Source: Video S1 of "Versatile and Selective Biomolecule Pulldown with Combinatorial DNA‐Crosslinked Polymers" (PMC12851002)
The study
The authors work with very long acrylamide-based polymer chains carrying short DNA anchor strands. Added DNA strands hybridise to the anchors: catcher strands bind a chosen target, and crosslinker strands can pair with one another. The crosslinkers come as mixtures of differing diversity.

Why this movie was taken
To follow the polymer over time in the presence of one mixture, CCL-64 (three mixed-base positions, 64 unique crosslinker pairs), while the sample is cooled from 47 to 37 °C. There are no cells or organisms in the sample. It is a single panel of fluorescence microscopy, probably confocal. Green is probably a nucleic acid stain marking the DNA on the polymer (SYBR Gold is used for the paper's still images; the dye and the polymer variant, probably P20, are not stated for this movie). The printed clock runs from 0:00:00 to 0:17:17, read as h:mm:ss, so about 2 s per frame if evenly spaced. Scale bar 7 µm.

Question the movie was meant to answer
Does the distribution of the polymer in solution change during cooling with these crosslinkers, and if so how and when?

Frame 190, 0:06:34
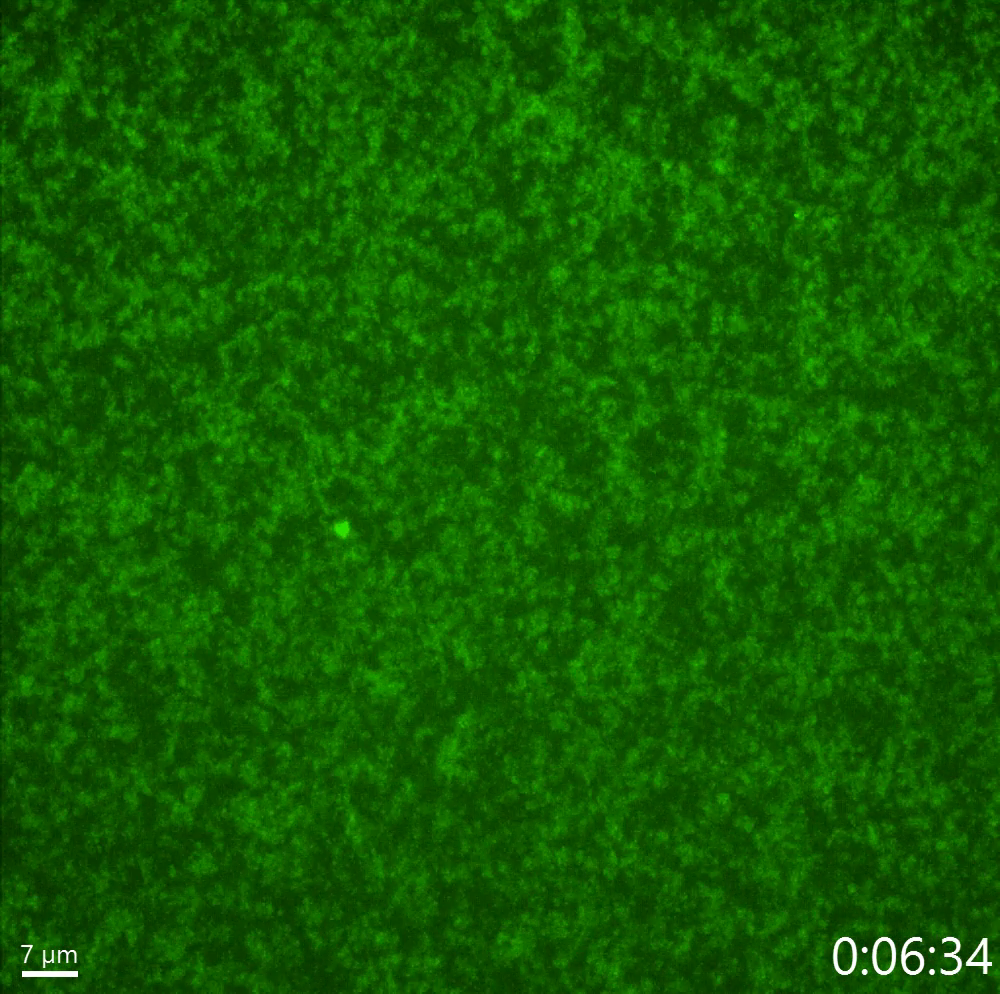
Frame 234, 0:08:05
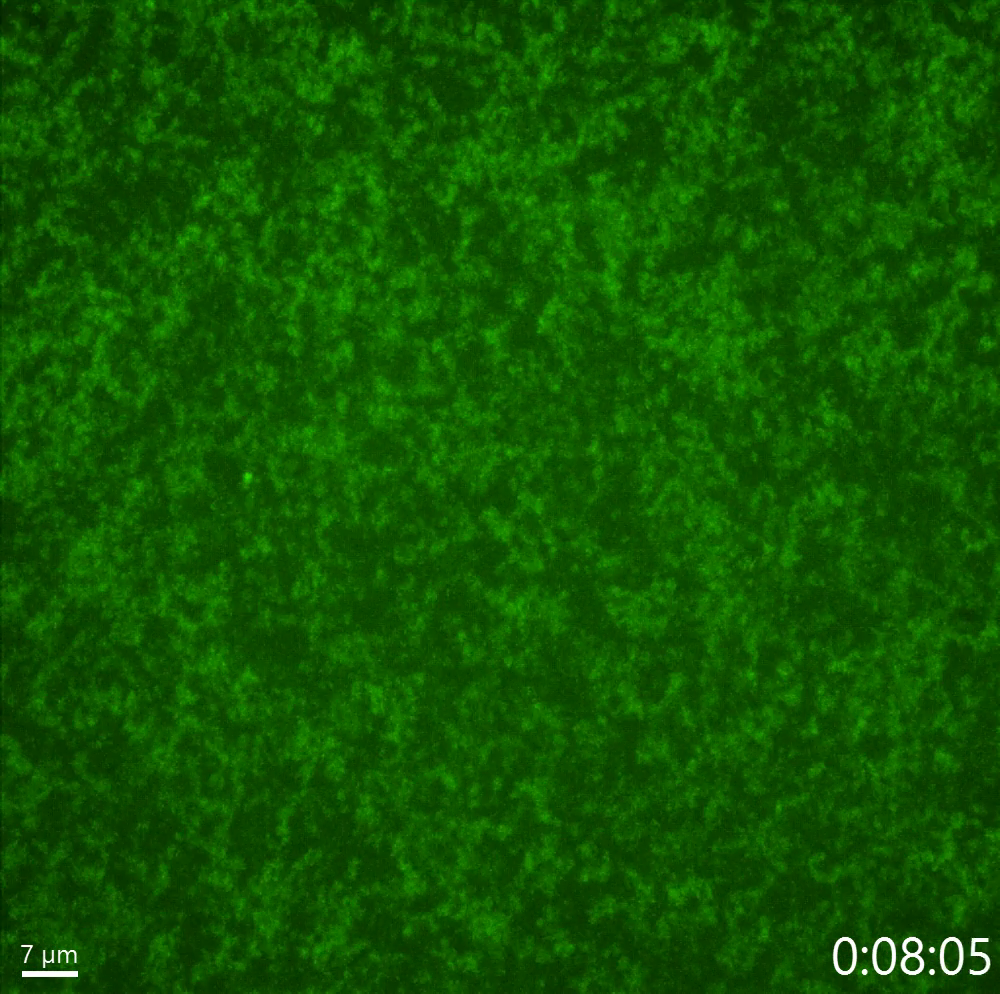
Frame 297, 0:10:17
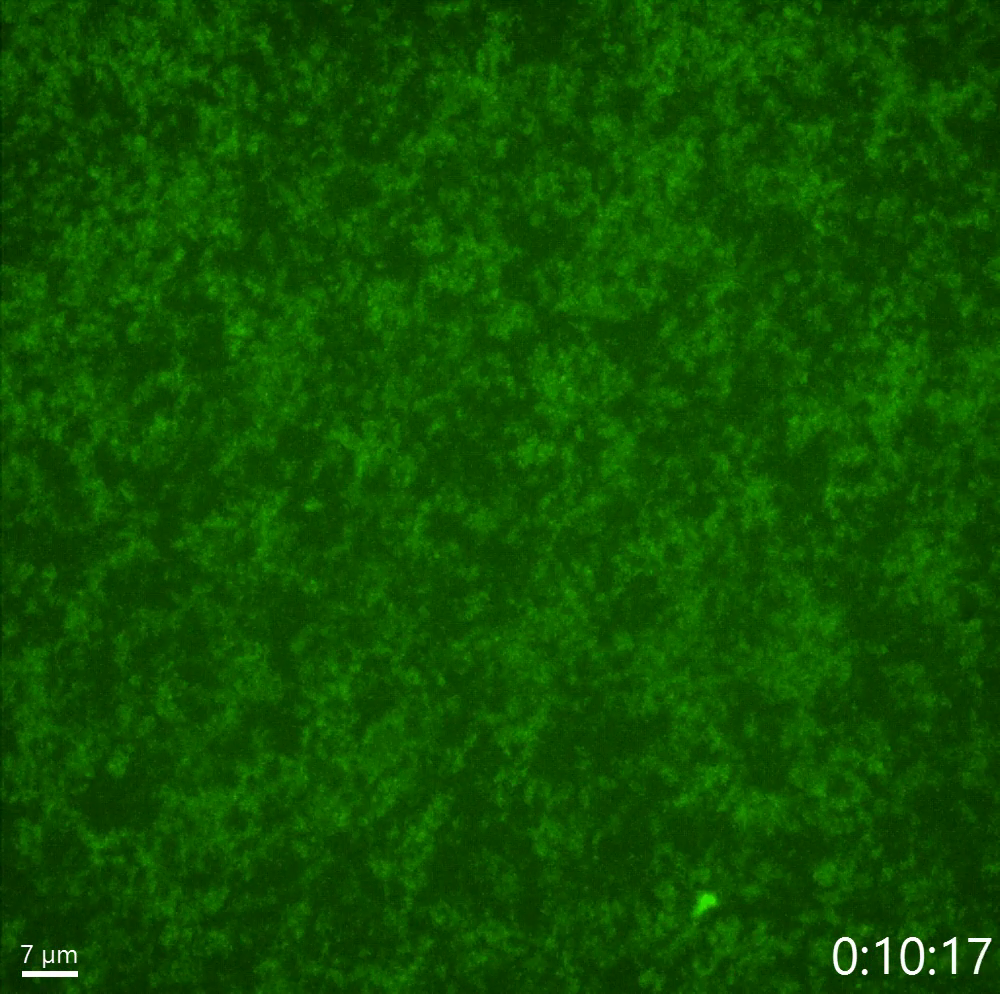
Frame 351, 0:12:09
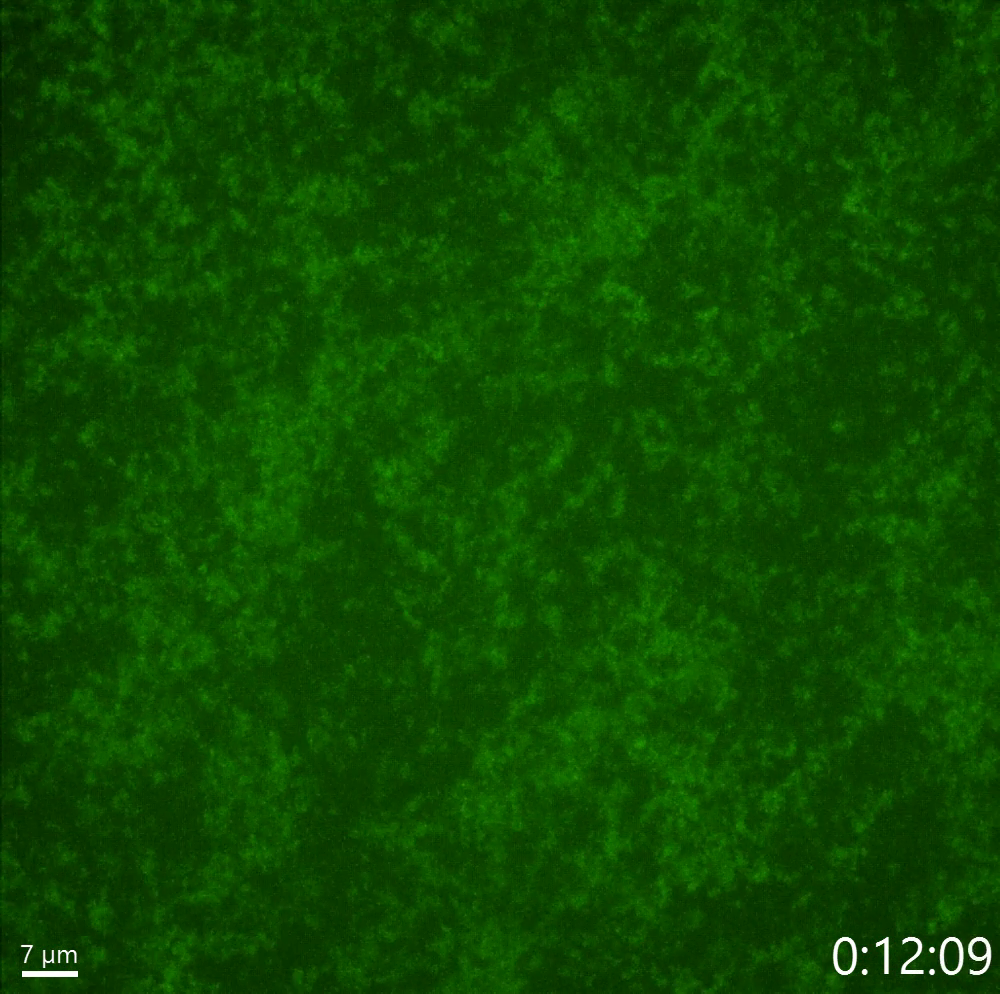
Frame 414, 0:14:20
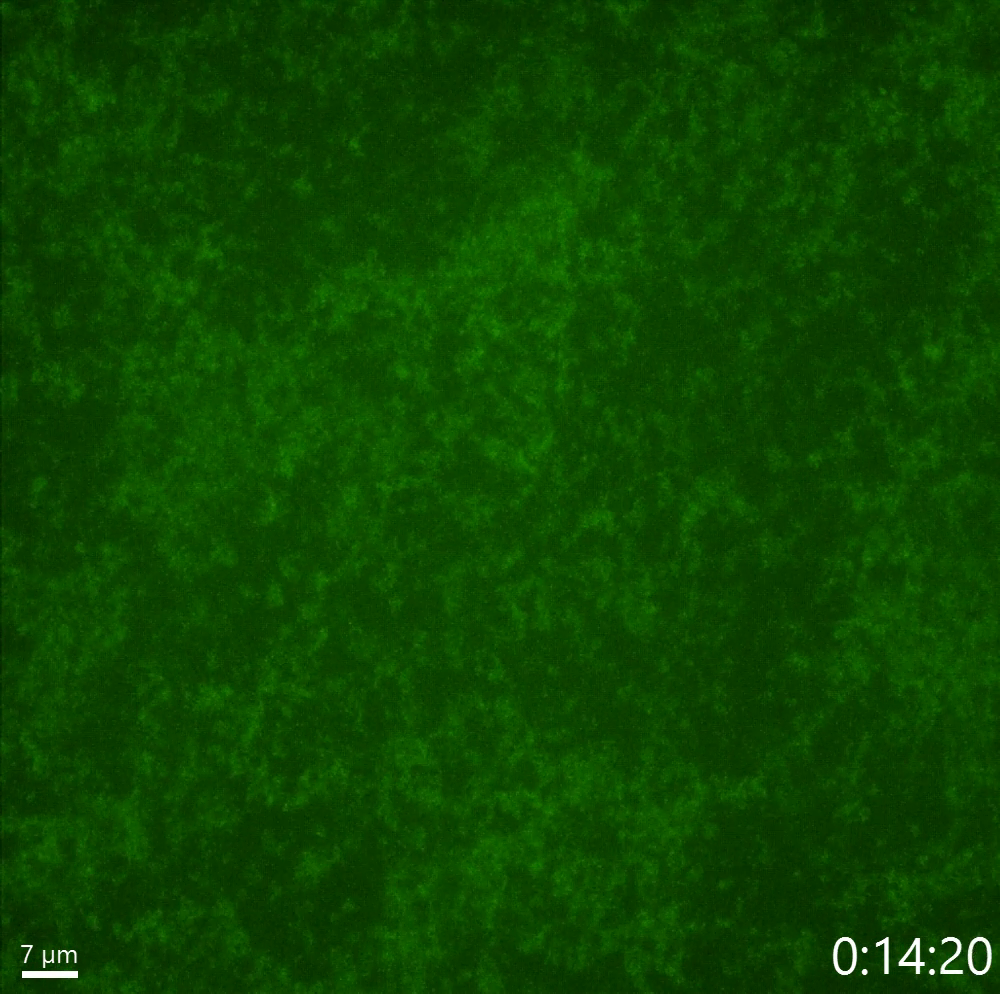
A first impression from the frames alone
Two-stage gathering: the fine grain nearly stops growing while flocs keep enlarging. Seen: the grain grows from about 1.5 µm to 2.5 µm in the first ten minutes, then stays near 2.7 µm. Meanwhile the same grains group into clouds tens of micrometres wide, with gaps of 10 µm or more. Nothing rounds up. Established: liquid droplets that can relax tend to fuse and become round, whereas bonded gels and colloids can arrest into open clusters. Inference: crosslinker pairs may lock a primary cluster at a set size, after which only cluster-to-cluster linking continues. Such a size limit would matter for how target-bearing polymer is captured or trapped. Loss of focus and overlap in depth could also flatten the grain curve or create the cloud pattern.

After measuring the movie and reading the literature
DNA-polymer grains slow while loose clouds form
In the one movie available, micrometre-sized grains in a cooling DNA-linked polymer roughly double in width and then level off at about ten minutes, while the grains gather into loose clouds for about three minutes more; fading of the image could hide some further grain growth, and what stops the growth is untested.

What would settle this could not be run: there is no second movie, no other crosslinker mixture over time, no raw stack, and the figure made from this movie (S6) could not be opened. The claim rests on one run. Two measurements also went against it. The clouds do not keep enlarging to the end: after frame 391 their absolute contrast rises in at most 1 of 9 parts of the field. And when I faded earlier frames as the movie fades, their grain read smaller, so roughly 20% of further growth could be hidden.

What remains is still visible. As the polymer cools, an even solution becomes grainy within about a minute. The grains widen from about 0.95 µm to 1.77 µm by frame 286, then stay at 1.8-1.9 µm. All 9 parts of the field show growth between frames 150 and 300; only 4 of 9 show any between 300 and 461. The levelling starts before most of the fading. Meanwhile the unevenness at the 8 µm scale, relative to the grain, rises from the level of randomly placed grains, 0.11-0.25 in simulation, to 0.8 by frame 391. All 9 parts show this rise between frames 300 and 391, and 6 of 9 show it in absolute contrast. So a grain holding nearly still while clouds gather is seen for about three minutes. Nothing rounds up into drops.

The field also flows, at up to about 1.1 µm/s between frames 191 and 291, and nearly stops by 371. I first thought flow drove growth. It does not fit: grains grew as steadily at half that speed, and levelled before the flow had slowed much. Once still, the clouds last over a minute while grain detail is largely replaced in 20 seconds, either because grains move or because material passes through focus.

I therefore read this as ordinary sticky aggregation into loose flocs, with the cause of the slowing unknown. That the crosslinkers fix a grain size is an untested idea, and a rigid lock is not supported. Fading, depth haze and settling probably shape the later part. The Methods' 50 µm stack every 5 seconds does not match the 2.08 seconds per frame on the clock.

The authors report particles within a minute, progressive enlargement and completion in under ten minutes, and irregular agglomerates at CCL-64 in Figure 1c. Clusters built from fixed DNA-linked grains and arrested, uneven DNA gels are known. New here is only the measured separation of two scales in this polymer, in one movie.

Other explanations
(1) Imaging: fading, haze and overlap flatten the grain curve and shift the balance to the clouds (about 24%). For: mean grey falls 103 to 65; the fading control hides about 20% growth; a 50 µm Z-stack is described; several flecks cross the whole field while staying visible for 25-104 frames, suggesting a projection or thick section (inference). Against: width is flat before most of the fading; 0.25 and 0.5 µm ratios do not fall much after f321 (0.76 to 0.71; 1.00 to 0.97), so simple progressive defocus is unlikely; chance overlap does not make the clouds.
(2) Uneven settling or transport without new bonds (about 13%). For: brightness falls and the clouds become nearly still as flow ends. Against: coarse unevenness already rises in 9 of 9 tiles while the sample still flows. No side view or stack to test it.
(3) Crosslinks lock a primary cluster at a set size and then only clusters link (about 8%). For: near-constant fine scale while the coarse scale rises, f300-391; no rounding. Against: later coarse growth absent (0-1 of 9 tiles); grain-scale detail changes within 10-20 s, so a rigid lock is not supported, though jiggling soft grains or passage through focus would also do this. Needed but impossible here: other crosslinker mixtures, cooling rates, reheating, FRAP, raw stacks.

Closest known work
Nearest opened: PMC12851002 (source, opened): same experiment; reports particles enlarging and completion under 10 min. Left as new: a measured near-plateau of the fine scale while a coarse scale rises for about 3 min more, in one movie. PMC6517385 (opened, matching passages): DNA-coated colloids joined by RNA linkers form fractal clusters from fixed grains; there the grain is manufactured. PMC8641940 (opened, matching passages): DNA nanostar gel quenched into coexistence, coarsening slowed or arrested, uneven structure and dynamics; different material, light scattering. PMC10716043 (opened, matching passages): same polymer family and CCL-64, gelation near 0.2% when polymer blobs overlap; no coarsening movie in the passages read. Abstract only: PMC7875975 (simulated network coarsening), PMC11869300 (confocal gelation of depletion-flocculated colloids), PMC10044877 (DNA droplets that fuse).

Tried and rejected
Flow as the control of grain growth: came out against, since growth rate does not follow speed. Chance overlap as sole cause of clouds: rejected. Filter ceiling for the plateau: rejected. Fading as cause of the plateau: not rejected, limits the claim to less than about 20-25% further growth. Duplicate frames and saturation: none. Simple progressive defocus: not supported. Rigid gel: not supported, but focus drift is an alternative. Projection test from the motion peak's shape: inconclusive. Full-image correlation length (2 to 18 µm): not used, inflated by fading fine contrast and uneven illumination. A faint video-compression pattern repeating every few pixels exists; its effect on grain width was not separately tested. Scripts at checks returned nothing and were rerun smaller.

